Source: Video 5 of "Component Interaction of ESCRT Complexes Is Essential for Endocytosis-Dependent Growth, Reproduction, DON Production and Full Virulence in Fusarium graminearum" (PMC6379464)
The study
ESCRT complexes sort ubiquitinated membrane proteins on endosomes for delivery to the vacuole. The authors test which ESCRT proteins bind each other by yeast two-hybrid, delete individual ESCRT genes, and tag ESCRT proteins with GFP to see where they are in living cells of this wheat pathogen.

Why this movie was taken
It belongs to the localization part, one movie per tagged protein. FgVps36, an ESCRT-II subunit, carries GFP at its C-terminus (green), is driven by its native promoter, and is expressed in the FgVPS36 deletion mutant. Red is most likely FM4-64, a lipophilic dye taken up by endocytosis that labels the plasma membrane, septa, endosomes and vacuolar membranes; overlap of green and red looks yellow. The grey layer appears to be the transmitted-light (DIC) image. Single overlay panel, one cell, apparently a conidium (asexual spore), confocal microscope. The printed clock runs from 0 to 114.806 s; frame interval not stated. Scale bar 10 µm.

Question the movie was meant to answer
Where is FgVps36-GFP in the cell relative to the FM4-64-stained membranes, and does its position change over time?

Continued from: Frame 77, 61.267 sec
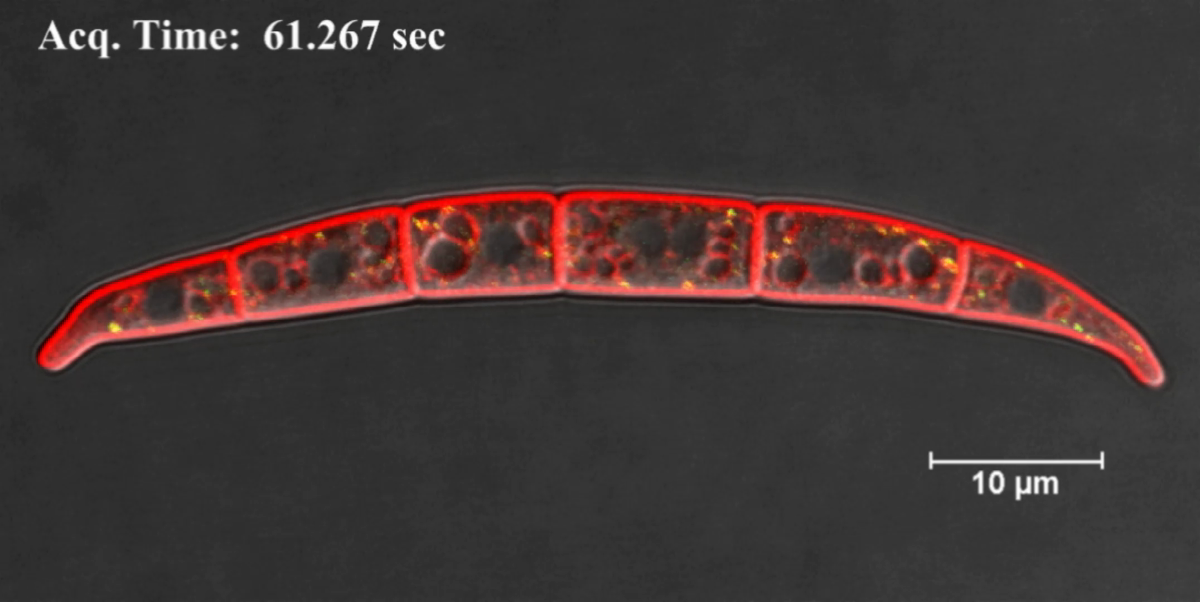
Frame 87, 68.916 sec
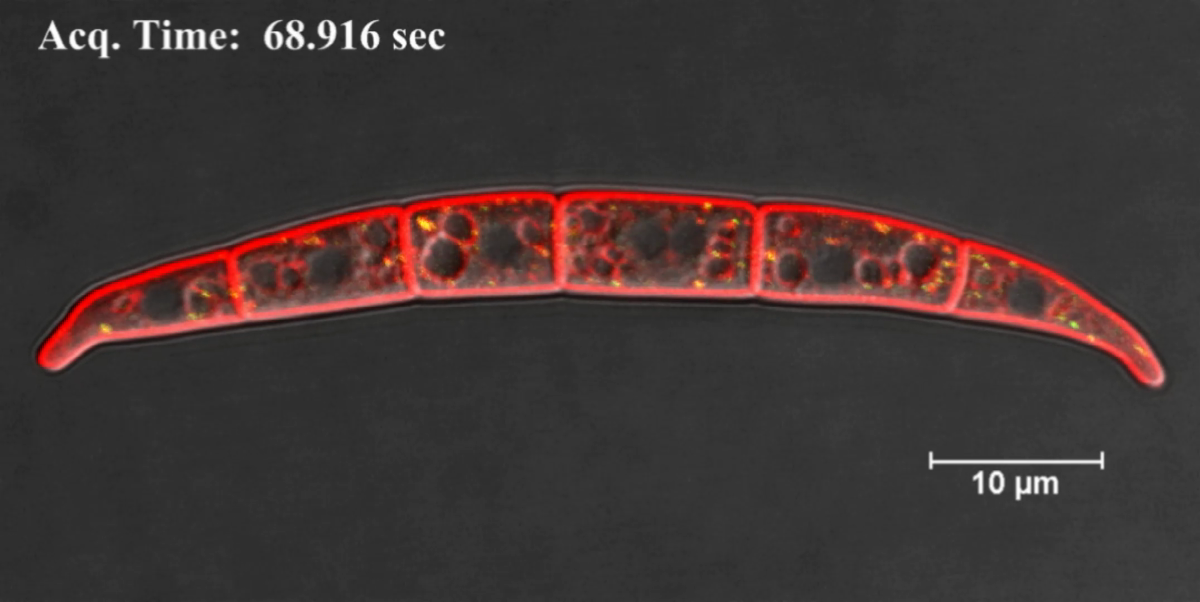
FgVps36-bearing endosomes keep regrouping in the same few places, and the parked ones move only by small steps. In the third compartment, the spots that had loosened stay dispersed at 65.1 s, then a bright cluster sits on the second-septum side of the smaller vacuole by 68.9 s, with about twice the FgVps36 signal of the scan before. This suggests net gathering at a favoured site, perhaps where tracks or vacuole contacts slow endosomes, although others may have come into focus. In the fifth compartment, the group beside the far septum thins into a string along the gap that curves below the largest vacuole, while the cortical strip keeps its signal. The neighbouring vacuoles remain intact, with no sign of fusion.

The FgVps36-rich spot in the sixth compartment stays bright within 0.3 µm of its earlier place, so its endosome is probably held there. The first-compartment spot takes one step of about 0.6 µm toward the tip by 65.1 s and then stops, as a briefly released endosome would. The fourth compartment's spot beneath the cortex covers a similar distance toward the far septum in two small shifts, so slow creep describes it better than complete arrest.

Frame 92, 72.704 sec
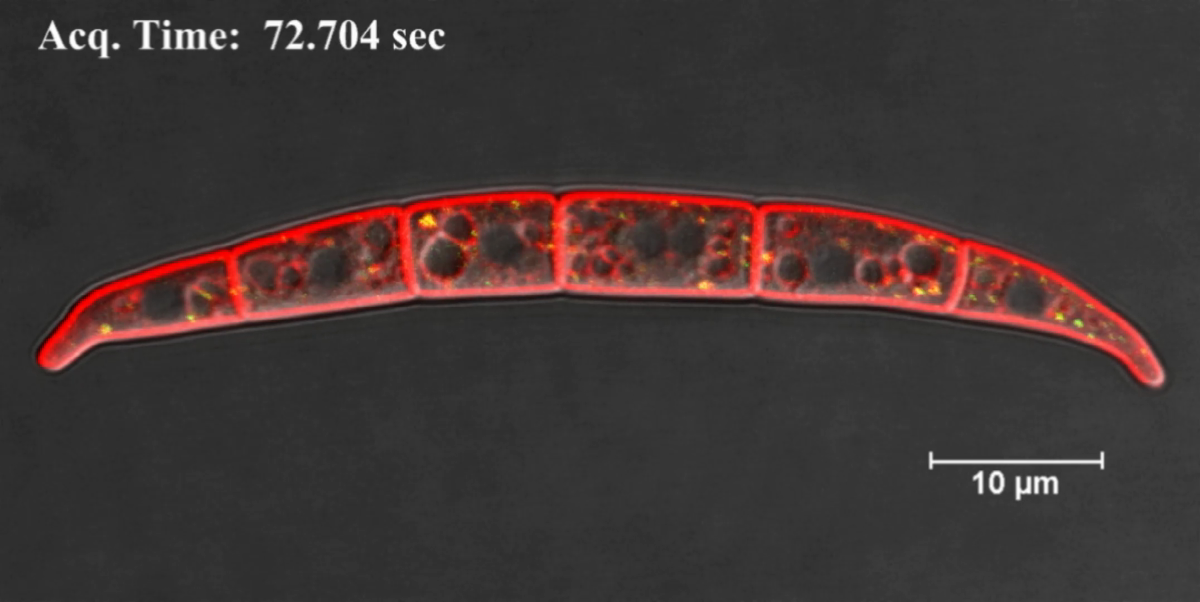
FgVps36-bearing endosomes beside the fifth compartment's far septum swing from dispersal to gathering within one scan. The string that lined the gap next to the vacuole is mostly gone, and a bright cluster now sits below the vacuole, near the opposite cortex, where its first spots had already shown. The endosomes could have moved the 1–2 µm around the vacuole, but separate spots arriving from another focal plane would look similar. The cortical strip thins at the same time, so its signal is also temporary.

Dye-rich, FgVps36-poor membrane stays wedged among the same compartment's vacuoles. It may be late endosomal or vacuolar membrane from which ESCRT-II has already dissociated, which would fit FgVps36 acting transiently on part of the endocytic route.

The third compartment's cluster holds its site beside the smaller vacuole and looks more compact. The first compartment's spot does not move, again suggesting tethering, while the fourth's cortical spot creeps another 0.3 µm toward the far septum. Other fourth-compartment spots now line the gap beside that septum. In the sixth, the FgVps36-rich spot holds its place as a neighbour nearer the presumed nucleus brightens to match it, while the spot near the tip largely fades.

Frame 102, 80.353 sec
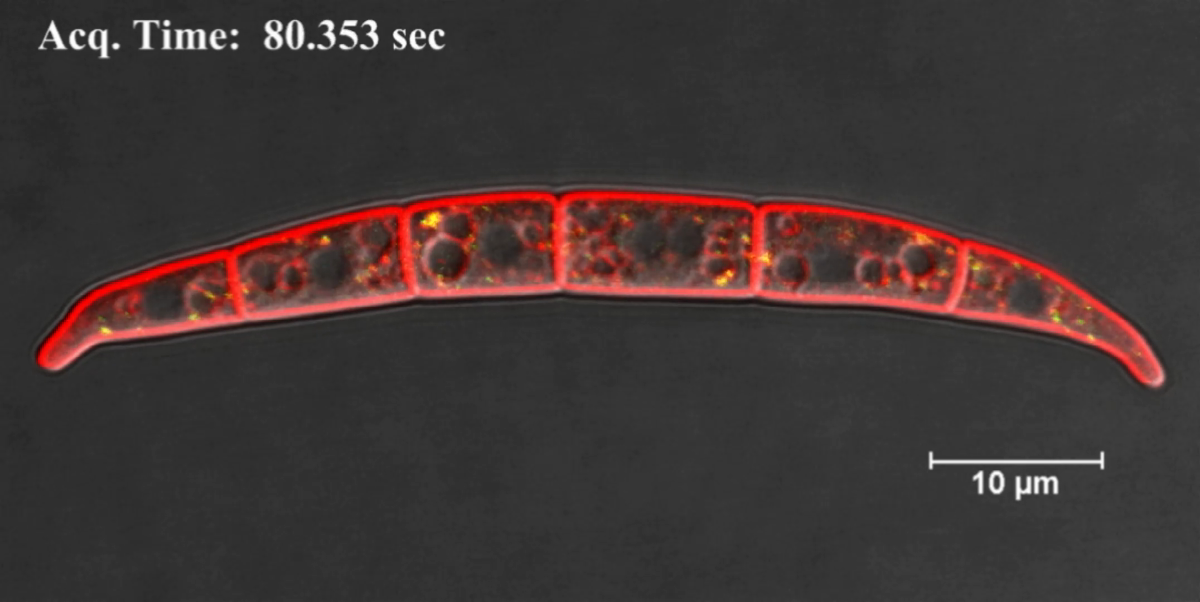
FgVps36-bearing endosomes shift back across the fifth compartment, while the third compartment's gathering site holds. The cluster below the vacuole near the far septum breaks into smaller spots by 76.5 s. By 80.4 s it is mostly gone, and a cluster lies beneath the opposite cortex, on the strip used earlier. Endosomes may be circulating round the vacuole, but no spot can be followed around it, and exchange with other focal planes would look the same.

The third compartment's cluster stays beside the smaller vacuole but becomes looser by 80.4 s without losing signal, so the compaction I noted did not progress to visible coalescence. Spots briefly appear near both cortices at 76.5 s without disturbing it. In the fourth compartment, the cortical spot that has been creeping toward the far septum advances another 0.4 µm by 76.5 s, then about 0.8 µm by 80.4 s, reaching the lower rim of the lowest small vacuole. There it is larger, with nearly twice the local FgVps36 signal, as if a slowly moving group had speeded up and been joined by other endosomes.

The first-compartment spot remains parked. The vacuoles stay separate, and their rims still lack continuous FgVps36.

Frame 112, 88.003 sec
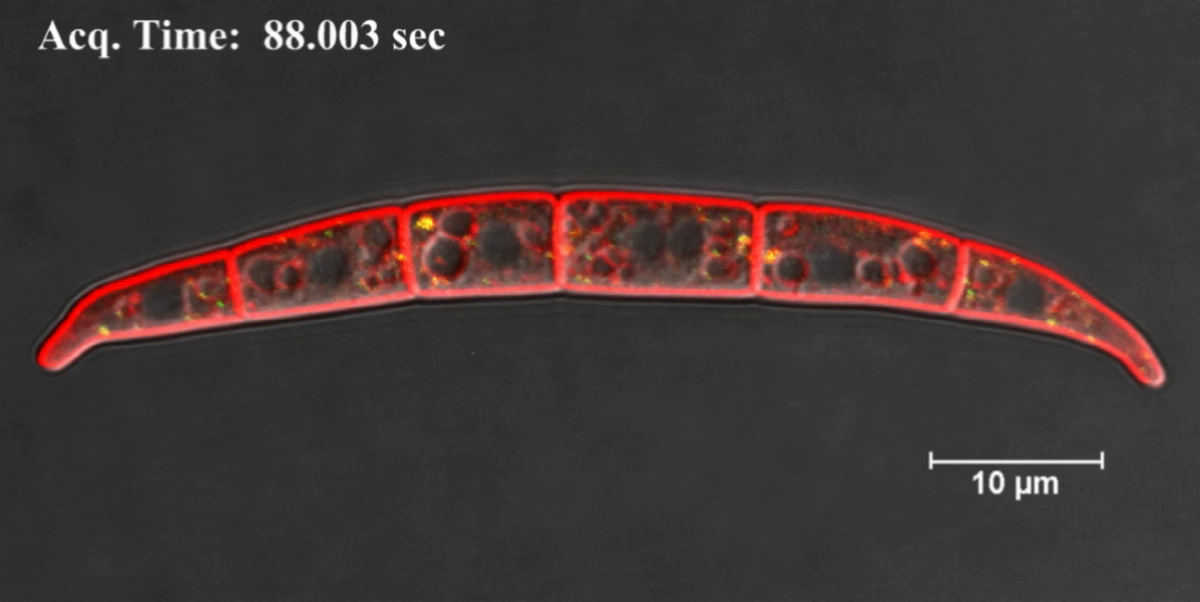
FgVps36-bearing endosomes in the fourth compartment leave the lowest small vacuole and regroup at the far septum. The cluster beside that vacuole is nearly gone by 84.2 s, when several spots line the gap beside the septum; by 88.0 s a compact group lies close to the wall. The group's slow approach along the cortex therefore seems to continue round the vacuole to the septum, though the last step is inferred. Across the same septum, FgVps36 spots persist in the fifth compartment and brighten about 0.5 µm inside it by 88.0 s. Facing groups could reflect traffic through a septal pore, but no spot is seen crossing, and separate gathering on each side explains them equally well.

In the fifth compartment, the cortical cluster disperses into a string around the vacuole by 84.2 s, and some spots line the cortex again by 88.0 s. The third compartment's cluster tightens again in place and is now about five times as bright as when it formed at 57.4 s. Its packing is reversible, but its content has built up over some 30 s: the site gains FgVps36-bearing endosomes faster than it loses them, or each endosome gains FgVps36. In the sixth, spots remain near the septum while those toward the tip thin. The first compartment's spot remains parked.

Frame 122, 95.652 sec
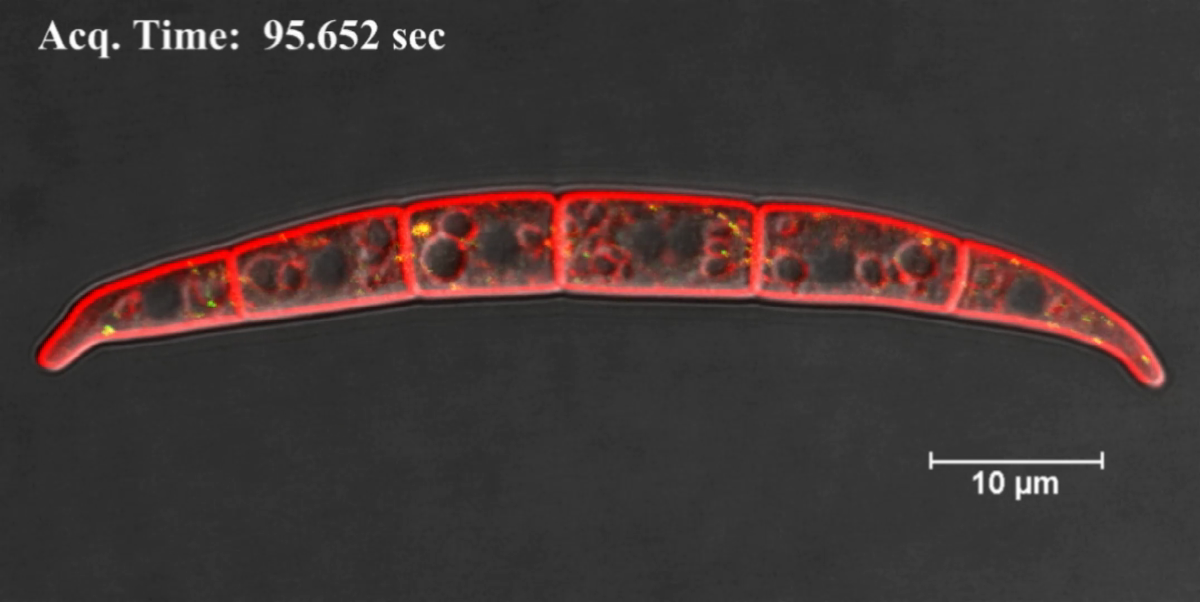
FgVps36-bearing endosomes on the two sides of the fourth septum disperse, but not together. In the fourth compartment, the compact group at the wall has pulled back toward the small vacuoles by 91.8 s, while the group facing it in the fifth compartment still holds its place. By 95.7 s the first is a string running from the cortex past those vacuoles, and the second has mostly gone. This staggered loss fits separate gathering on each side better than shared traffic through a pore, though exchange between scans cannot be excluded. The string again suggests a crowd of individual endosomes, perhaps spreading along a track.

The third compartment's cluster stops growing and edges toward the second septum, with some spots spreading along that wall beside the larger vacuole. The fifth compartment's largest vacuole, nearly round for most of the movie, is now oval, about 1.9 by 1.3 µm across its clear interior. That interior keeps its area, so the vacuole is probably being remodelled or tilting rather than swelling. The first compartment's spot remains parked. Nearer the first septum, dye-poor FgVps36 spots also become conspicuous. In the sixth, the group beside the septum fades by 91.8 s as spots appear near the tip, repeating an earlier shift, but too fast to link individual endosomes. Vacuole rims still lack continuous FgVps36.

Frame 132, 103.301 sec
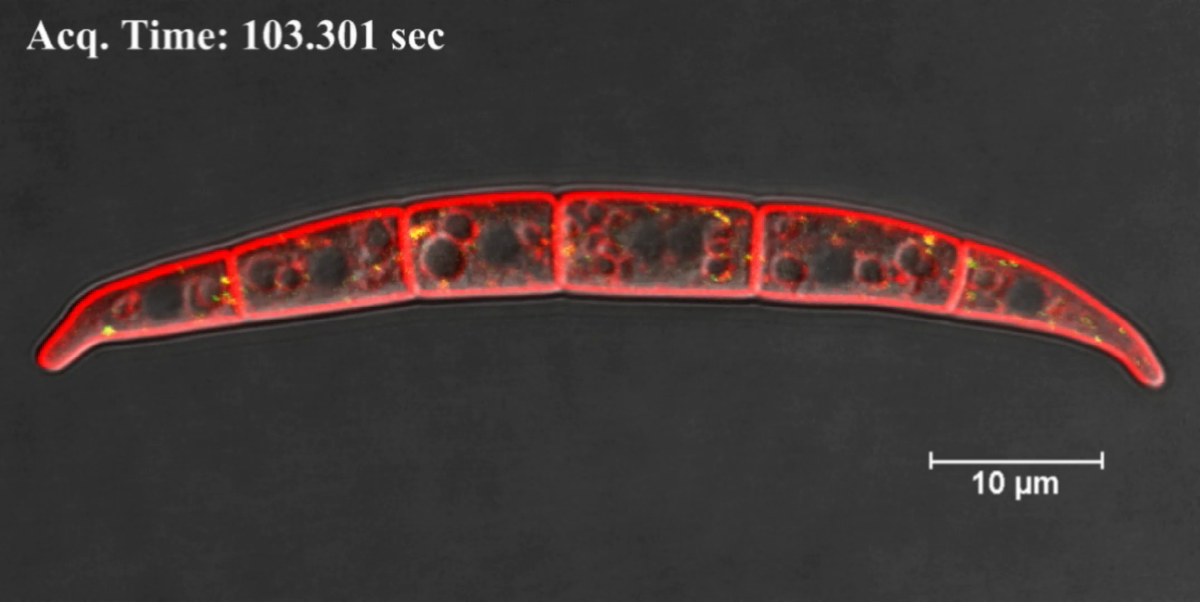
FgVps36-bearing endosomes in the fourth compartment gather in the gap beside the far septum by 99.5 s, then separate by 103.3 s into a streak beneath the cortex and several spots around the lowest small vacuole. The spots follow part of that vacuole's rim, but as separate dots. Endosomes pressed against the vacuole therefore explain them better than FgVps36 spread through its membrane. Docking before fusion is possible, but the vacuole persists and no fusion is visible.

In the fifth compartment, a cluster brightens between the largest vacuole and the cortex and holds through both scans. The vacuole itself stretches further, to about 2.1 by 1.1 µm in its clear interior. The dye-rich patch between it and its small neighbour, which has been building for more than 30 s, is at its brightest at 99.5 s and still carries almost no FgVps36. This again shows that not all endocytic membrane carries ESCRT-II; its place between two vacuoles suggests vacuolar or late endosomal membrane.

The third compartment's cluster loosens into a dimmer group, with part of its signal now lying along the second septum beside the larger vacuole. In the sixth, spots become prominent near the septum as those toward the tip thin, repeating the earlier alternation. The first compartment's tip-side spot remains parked.

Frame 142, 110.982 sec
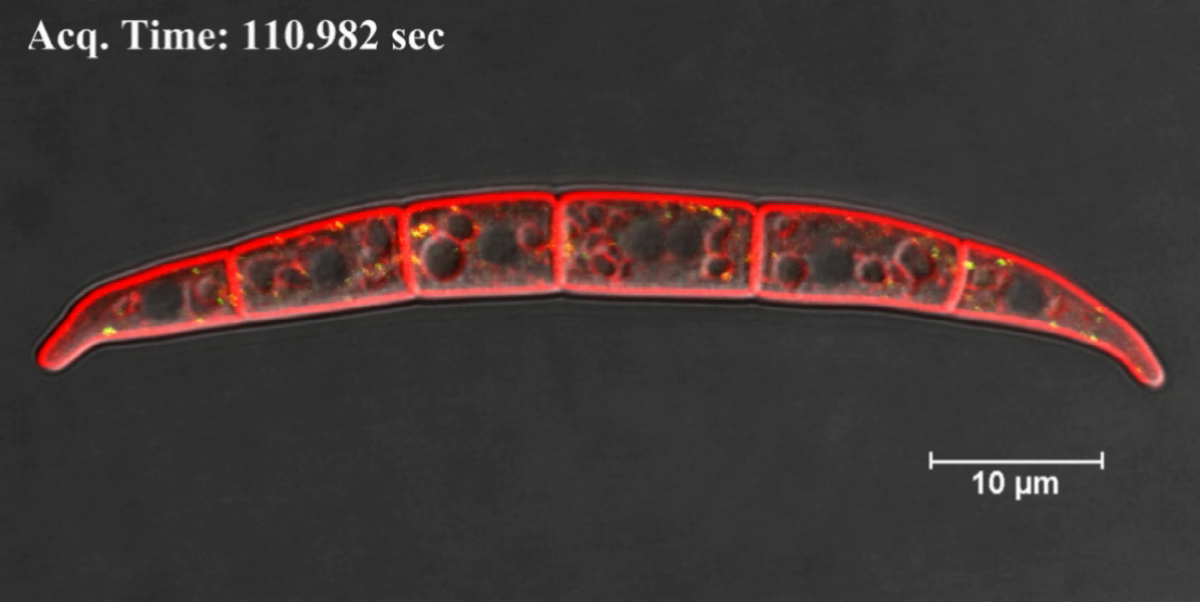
The vacuoles themselves now remodel. In the fourth compartment, two small vacuoles stacked beside the far septum are divided by a dye-labelled wall through 107.1 s; at 111.0 s that wall is gone, and one elongated vacuole occupies their place, its outer rim intact. This looks like fusion of the two, which in F. graminearum depends on the Rab7 activator FgMon1 (PMC4674805), although one could have slipped out of focus. No FgVps36 patch marks the wall that is lost, in keeping with ESCRT-II acting before the vacuole. The fifth compartment's largest vacuole stays stretched, and the dye-rich patch beside it drops sharply by 107.1 s, so that membrane was spread out, absorbed or lost from focus.

FgVps36-bearing endosomes return to the second compartment's cortex, a strip they also used earlier: spots appear between the presumed nucleus and the cortex by 107.1 s, and a broken string hugs it at 111.0 s. In the third compartment, the cluster separates into spots at the same site, and dye-poor specks over the large vacuole at 107.1 s are few by 111.0 s, again favouring passage above or below it. In the fourth, the dots around the lowest small vacuole reduce to one bright spot, which dims but remains at 111.0 s. The fifth compartment's cluster disperses, spots stay near the sixth compartment's septum, and the first compartment's tip-side spot is still parked.

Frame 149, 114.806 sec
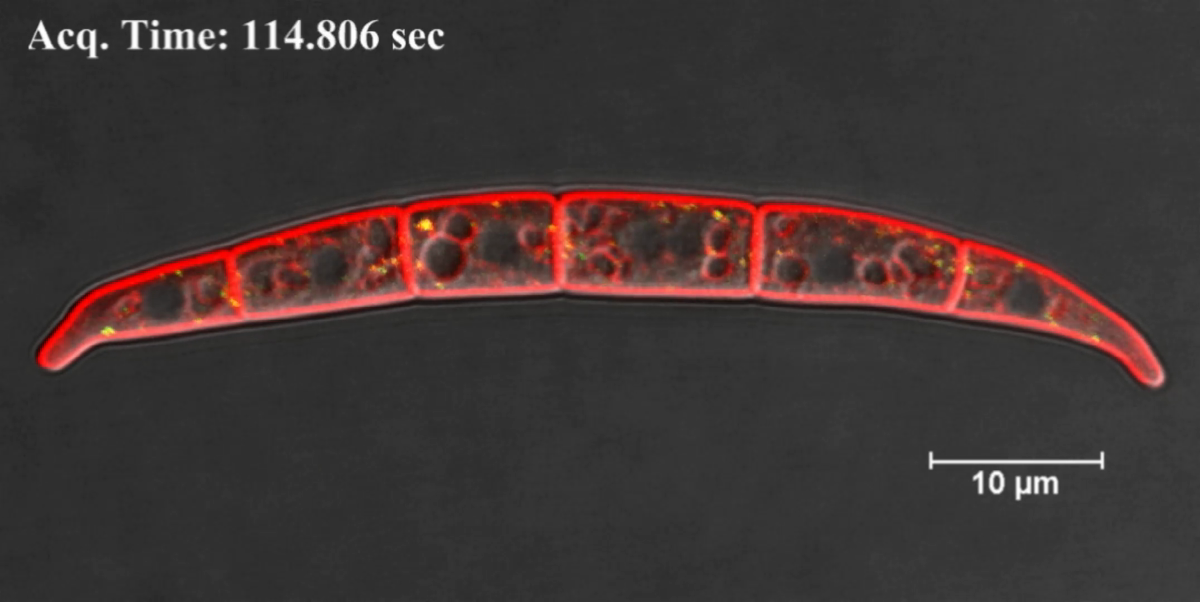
FgVps36-bearing endosomes end the movie as they began, on spots that keep regrouping, while some of the vacuoles around them have changed shape. The vacuole that seems to have formed from two in the fourth compartment is still single and more rounded, which supports fusion over a passing focal change. The fifth compartment's largest vacuole is now about 2.3 by 1.0 µm inside, with FgVps36 spots along its septum-facing side. In the third compartment, the loose spots tighten into one compact, bright group beside the smaller vacuole, while others become prominent near the third septum and opposite cortex. As that group has tightened and loosened repeatedly, this looks like crowding again rather than endosome fusion. The second compartment's cortical string is largely gone, and the bright group near the sixth compartment's septum fades. The first compartment's tip-side spot stays parked, probably tethered.

Across about 115 s, FgVps36 remains on discrete spots that mostly overlap dye-labelled puncta, without continuously outlining the plasma membrane, septa or vacuoles. This fits ESCRT-II working on endosomes, some moving and some held. Dye alone cannot identify the endosome stage, and sampling every 3.8 s cannot show whether motors carry them; a Rab5 or Rab7 marker and microtubule disruption would test these points.

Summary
In yeast and other eukaryotes, ESCRT-II works on endosomes: Vps36 binds ubiquitinated cargo and endosomal lipid, and ESCRT-II helps recruit ESCRT-III, which buds the cargo inward for delivery to the vacuole. In this six-compartment conidium, FgVps36-GFP sits on small spots throughout the 115 s, about four in five on locally raised dye. The presumed endosomes regroup within one 3.8 s scan, while septa and most larger organelles hold their places. In the third compartment, a first cluster on the cortex side of the smaller vacuole largely goes by 19.1 s. A second, on that vacuole's septum side, forms at 57.4 s, brightens about fivefold by 88.0 s, then partly spreads along the septum. In the fifth, spots repeatedly gather along the cortex and around the largest vacuole. A first-compartment spot, apparently the same one, moves about 2 µm toward the tip between 26.8 and 38.3 s, steps once more by 65.1 s, then stays within about 0.4 µm. Late on, vacuoles remodel: two small ones in the fourth compartment become one between 107.1 and 111.0 s, probably by fusion, and the fifth compartment's largest vacuole stretches from nearly round to about 2.3 by 1.0 µm. No fusion of an FgVps36 spot with a vacuole is seen.

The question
FgVps36-GFP lies on discrete cytoplasmic puncta, most overlapping FM4-64-type puncta, near the cortex, septa and vacuoles. It does not continuously outline the plasma membrane, septa or vacuole rims; 0, 61.3 and 114.8 s show this. The overlap is well above chance: 81% of spots sit on raised dye, against about a quarter when the positions are shifted by 1–1.5 µm. Positions do change, yet unevenly: most spots rearrange between scans, while the first-compartment spot is parked for the last 50 s. The movie answers location clearly at the level of puncta versus large membranes, and change over time only partly. The dye cannot tell early from late endosomes, and sparse single-plane scans cannot separate transport from focal shifts or exchange of FgVps36.

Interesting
1. FgVps36 builds up beside the third compartment's smaller vacuole from 57.4 to 88.0 s. In Aspergillus nidulans, tagged ESCRT-III Vps32 forms static, dye-labelled aggregates beside vacuoles, partly because its tag slows release (PMC2884189). This site could be late endosomes docking, crowding at a track junction, or slowed release of tagged FgVps36. The build-up is fairly certain, its cause is not. Fast volume imaging with Rab7 and microtubule markers, and a differently tagged FgVps36, would test this.

2. The first-compartment spot moves, then parks. On yeast endosomes, ESCRT-III assemblies last only 3–45 s (PMC5665648), so FgVps36 persisting for at least 50 s suggests repeated rounds or several endosomes held together. Confidence is moderate, because identity is inferred between scans. Sub-second tracking, with dynein or kinesin-3 mutants, would tell; photobleaching would show whether FgVps36 exchanges on a parked spot.

3. FgVps36 and dye are unevenly matched: a near-stationary sixth-compartment spot (about 46–73 s) is FgVps36-rich and dye-poor. A patch between the fifth compartment's vacuoles, brightest near 99.5 s and much weaker by 107.1 s, is the reverse. These may be endosomal and vacuolar membranes at different stages, or endosomes fed by biosynthetic traffic. Confidence is low to moderate, given channel scaling. Simultaneous two-channel imaging with Rab5, Rab7 and Golgi markers, plus a dye pulse-chase, would test it.

